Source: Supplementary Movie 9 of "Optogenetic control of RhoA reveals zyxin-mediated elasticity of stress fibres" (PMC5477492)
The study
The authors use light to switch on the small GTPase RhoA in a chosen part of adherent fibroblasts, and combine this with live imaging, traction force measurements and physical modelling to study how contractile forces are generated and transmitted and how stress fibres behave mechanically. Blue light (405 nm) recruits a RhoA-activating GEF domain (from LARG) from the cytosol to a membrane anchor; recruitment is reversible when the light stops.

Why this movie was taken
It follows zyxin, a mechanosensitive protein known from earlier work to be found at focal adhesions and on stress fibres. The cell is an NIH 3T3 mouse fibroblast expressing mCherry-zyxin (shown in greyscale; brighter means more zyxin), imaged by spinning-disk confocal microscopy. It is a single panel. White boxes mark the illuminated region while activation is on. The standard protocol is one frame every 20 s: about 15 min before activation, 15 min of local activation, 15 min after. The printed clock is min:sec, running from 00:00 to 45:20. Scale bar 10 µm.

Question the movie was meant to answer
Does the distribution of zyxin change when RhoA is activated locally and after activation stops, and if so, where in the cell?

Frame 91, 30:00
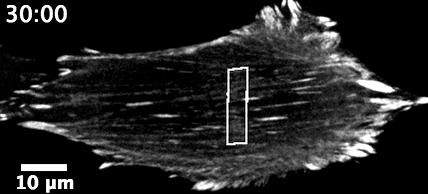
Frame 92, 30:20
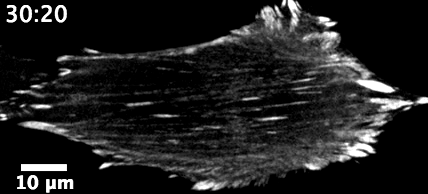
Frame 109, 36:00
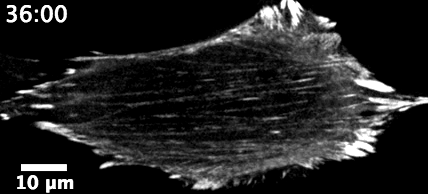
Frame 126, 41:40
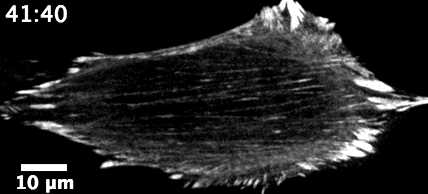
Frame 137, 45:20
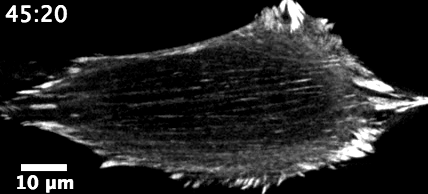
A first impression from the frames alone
A row of discrete zyxin foci appears on relaxation rather than during contraction. From about 31:20, after the box disappears, zyxin forms short foci aligned across neighbouring fibres at the strip's lower end. They are brightest near 33:20 and gone by about 40:00, while the haze is fading. The change from haze to foci coincides with fibre reversal. A segment weakened or remodelled during activation may re-lengthen first, or strain may concentrate at the border between formerly active and inactive fibres. New contacts or local actin compaction remain possible.

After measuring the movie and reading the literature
Zyxin spots appear as contracted fibres recoil
In one cell, about a minute and a half after a light-driven contraction was switched off, a small cluster of zyxin spots lit up on three or four neighbouring fibres in a region that was recoiling, and faded over several minutes; why those fibres and not others is not known.

First, what failed or could not be done. The idea needs focus-bearing fibres to stretch more than their neighbours; they do not. With non-overlapping bands and windows clear of the foci, three focus bands changed by +4.7, +3.8 and -0.9 px, against +0.6 to +7.2 px in 12 other strip bands. Over 25 bands, lengthening and focus brightness are unrelated (Spearman 0.11). Only 1 of the strip's 2 ends shows foci. Actin thinning, vinculin at the foci and repetition cannot be tested here.

What is seen stands: one event in one cell. Zyxin spots appear on three or four neighbouring fibres at and just below the lower end of the former strip, rising from frames 95-97, peaking at frames 99-103 (around 33:00-33:40) and fading by about frames 111-121, while the diffuse strip signal falls. Contrast with the same fibres alongside goes from 1.23 to 1.48 and back to 1.05. The drawn box hides part of the site until frame 91, and one row has a faint precursor.

The spots sit in a recoiling region. Just below the strip, fibres shortened by about 8.5 px during activation and turned round at about frames 91-95, before the zyxin peak. In 3 of 3 focus bands displacement steps up across the foci, although the foci themselves may bias that estimate, and a strip band without comparable foci has an equal step. Two rows drift with their fibres and one is nearly fixed. This resembles the strain sites in PMC3749209, smaller and slower. I put strain sites at about 50%.

The trigger is open. The adjacent margin was retracting before light-off and reached its innermost point at frame 102, when the foci peaked; the whole lower band brightened too. Fibres to the right of the foci shortened, so local compaction or folding is a fair rival, as are adhesions for the stationary row.

The source paper reports zyxin during activation and flow reversal afterwards. Fig. 5c shows only decay after light-off, Supplementary Fig. 1c counts adhesions in this cell during activation, and no passage I read describes late foci. No other supplied movie shows zyxin. What is left as new is the setting, seen once; the mechanism is untested. Imaging zyxin with actin and vinculin in several cells, with the strip far from a moving margin, would decide it.

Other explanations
1. Margin retraction, not light-off, is the trigger of the strain or of the zyxin rise (about 45% that it contributes; not exclusive of the main reading). FOR: the adjacent margin retracts from y 184 (f75) to 171 (f102) and re-spreads by f111; foci peak at its innermost point and the whole lower band brightens. In focus bands the right side moves, in the upper strip the left side. AGAINST: retraction began about 5 min before light-off, whereas separation turned round at f91-95.
2. Adhesions, new or strengthened (about 20%). FOR: y150 focus is nearly stationary and its band does not lengthen in the strict test. AGAINST: y140 and y144 foci drift; short life; no matching row in one vinculin cell.
3. Local compaction, thickening or focus change as the edge folds in (about 20%). FOR: flanks brighten (30 to 37 and 47 to 60), and the fibre right of the foci shortens. AGAINST: contrast to flanks rises, and at the foci the profile is extension.
4. Spread or remnant of the activation haze (about 5%). AGAINST: haze falls as foci rise; below the strip it dimmed in mid-activation.
5. Display or compression artefact (under 3%).

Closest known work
Nearest: PMC3749209 (opened by passages). Same: local, transient zyxin on a stress fibre with flanking marks separating; no vinculin. Differs: spontaneous single events with actin imaged, faster and longer (2-5 µm in under a minute).
PMC3711034 (opened by passages). Same: transient zyxin after a mechanical trigger; it cites Smith 2010 and Colombelli 2009 for local loss of tension sending zyxin to damaged sites. Differs: AFM damage.
PMC11118565 (opened by passages): reconstituted strain sites and zyxin flashes after ablation; differs in system and trigger.
PMC5477492 (source, opened): zyxin during activation and recoil afterwards, not zyxin foci during recoil.
PMC2954498 and PMC8684727 could not be opened and may hold closer cases.
Left as new: only the setting, one clustered zyxin event after an optogenetic contraction ended.

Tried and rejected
My first claim that lengthening across the foci is exceptional was withdrawn: its bands overlapped and its controls lay outside the strip; the fair test finds it within the range of other strip fibres.
Transient detector and three-row detector were not specific: 65 separate rows, and the four inspected included adhesions and general brightening of the lower band. So I cannot say whether such rows are commoner at the strip end.
Intensities in areas crossing the box line (f47-91) were not used. Tracking the foci directly hit the search limit. Long-interval correlations had low scores and were replaced by incremental tracking; its synthetic check read 0, 0.5, 1.25 px as 0.13, 0.33, 1.20, an error of about 0.1-0.2 px per step. The transient maps of the other movies use other markers and cannot count against zyxin foci.

